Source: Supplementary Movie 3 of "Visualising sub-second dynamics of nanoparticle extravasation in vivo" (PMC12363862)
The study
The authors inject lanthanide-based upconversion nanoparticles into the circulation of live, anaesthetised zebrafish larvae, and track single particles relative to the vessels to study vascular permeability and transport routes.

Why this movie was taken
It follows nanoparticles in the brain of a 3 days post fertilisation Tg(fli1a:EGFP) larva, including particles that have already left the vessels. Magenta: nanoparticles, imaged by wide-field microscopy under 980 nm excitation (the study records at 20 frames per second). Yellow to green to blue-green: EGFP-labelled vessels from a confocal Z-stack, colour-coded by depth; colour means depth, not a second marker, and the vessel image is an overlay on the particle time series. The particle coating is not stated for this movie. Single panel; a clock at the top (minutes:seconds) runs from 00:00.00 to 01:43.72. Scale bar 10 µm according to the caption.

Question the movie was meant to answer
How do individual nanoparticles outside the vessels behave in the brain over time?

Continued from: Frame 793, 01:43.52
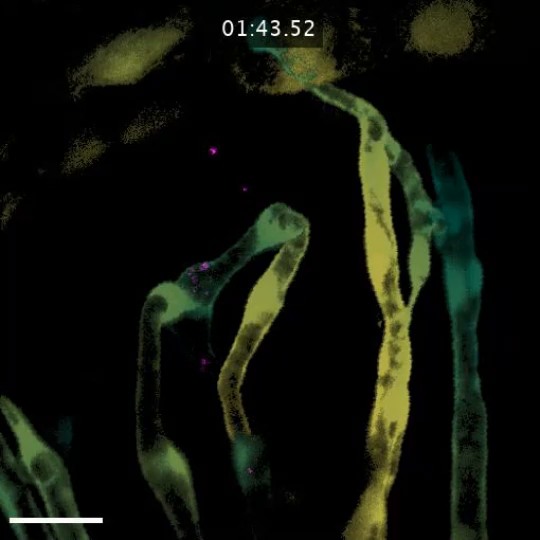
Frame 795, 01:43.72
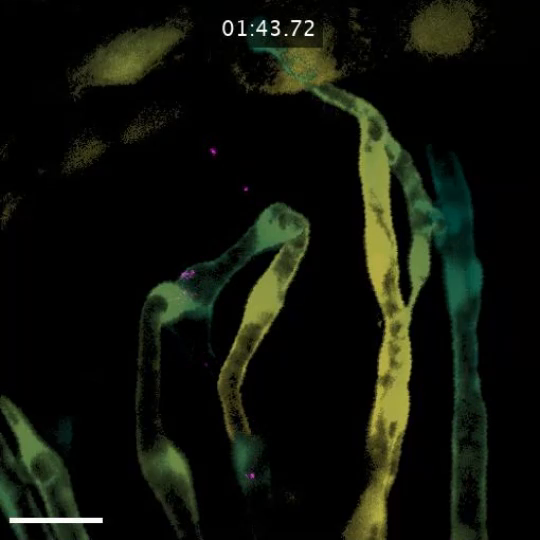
Blood flow is still the likeliest reason particle signals in the hook redistribute over this last 0.2 s, while the two particles in brain tissue stay put. In the wide far limb, the scattered group condenses into one patch about 2 µm nearer the far corner, along the outer wall. If it is the same particle, it moved at roughly 10 µm/s, slow enough for near-wall drift or a lull between heartbeats, but a separate arrival is equally possible. Signal over the deeper segment below the lower limb brightens and shifts about 0.5 µm, consistent with passage or refocusing.

The signal beyond the endothelial process nearly fades again, leaving a faint point about 0.3 µm away. Having flickered at nearly this place over two seconds, it remains a possible but unconfirmed extravascular particle.

The brighter brain-tissue particle holds within 0.1 µm and the weaker within about 0.2 µm. Overall, the brighter one alternated long pauses with one fast run, and the weaker one moved from the vessel wall into tissue in slower stop-and-go steps. Both fit vesicle transport inside a cell, although no host cell is labelled and the point where either passed the endothelium was not resolved.

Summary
Blood in the larval brain capillaries carries nanoparticles past a thin endothelium whose barrier is probably still maturing. Most signals within the vessel outlines appear and vanish within a second or so, as expected for passage or movement through focus, with brief stops in the hook's lower limb.

Two particles behave differently. A brighter one is already in the brain tissue at the start. It rests until about 8 s, runs about 3.3 µm away from the hook by 10.4 s at roughly 1.4 µm/s, stops about 4 µm out by 12.3 s, then stays nearly parked, creeping about 1 µm farther by the end with small jerks. A weaker one is held at the inner wall near the bend from the opening view until 59 s. It then crosses the limb in projection to the outer wall by 64 s at about 0.5 µm/s, waits there until 70 s, and moves about 3.3 µm into the tissue by 90.5 s in steps of about 0.3 µm/s, with gaps in view after 80 s. Near 100 s both shift back together slightly, probably through tissue or larval movement.

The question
The movie answers partly. Extravascular particles are mostly held in place and move in occasional outward runs instead of diffusing freely. The brighter particle shows this best: its positions at 00:00.00 and 00:20.39 bracket the run, and 00:36.27, 01:09.47 and 01:43.72 show it held within about 1 µm afterwards. The weaker particle shows the sequence from vessel to tissue: inner wall (00:57.45), outer wall (01:09.21), beyond the bend (01:43.72). Its track is nearly continuous from 00:59.0 to 01:19.8, but its identity afterwards rests on heading. Another of the study's films, its Movie 1, shows a similar pattern: a particle held at a brain capillary wall leaves at about 1 to 2 µm/s, pauses for about 16 s, then runs again. Pause-and-run motion suggests vesicle transport inside a cell, but no host cell is labelled and depth is unmeasured. Whether the weaker particle passed through the endothelium on camera, or was already outside and moved around the vessel, cannot be told, and two particles cannot establish typical behaviour.

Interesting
1. The brighter particle's fast run between long pauses could be microtubule transport in a neuron, glial cell or macrophage. Moderately likely, because vesicles carrying upconversion particles in cultured neurons also stop and go (PMC11785820) and some brain cells take up leaked tracer at 3 days (PMC6726461), though fluid movement in a gap remains possible. Label candidate cells (elavl3, gfap, mpeg1) and endosomes (Rab5, Rab7), and acutely depolymerise microtubules with nocodazole.

2. The weaker particle ends about 0.7 µm, in projection, from where the brighter one began, and its path from the outer wall leads toward that place. Both may use a shared route, such as one cell process or an extracellular gap leading from the bend. Low to moderate confidence, because depth is unknown and there are only two particles. Track many particles in three dimensions with membrane and extracellular-space labels.

3. The weaker particle waits at the vessel for about a minute, then crosses the limb's width against any expectation from flow before leaving. This could be vesicular transcytosis around the endothelial cell, which other work finds abundant at 3 days while tight junctions already stop gold nanoparticles (PMC6726461), or travel in a perivascular cell by a particle that had left earlier. Low to moderate confidence. Image particle and wall together in fast three dimensions with junction (VE-cadherin, ZO-1), endosome and perivascular-cell labels, and compare after inhibiting endocytosis.

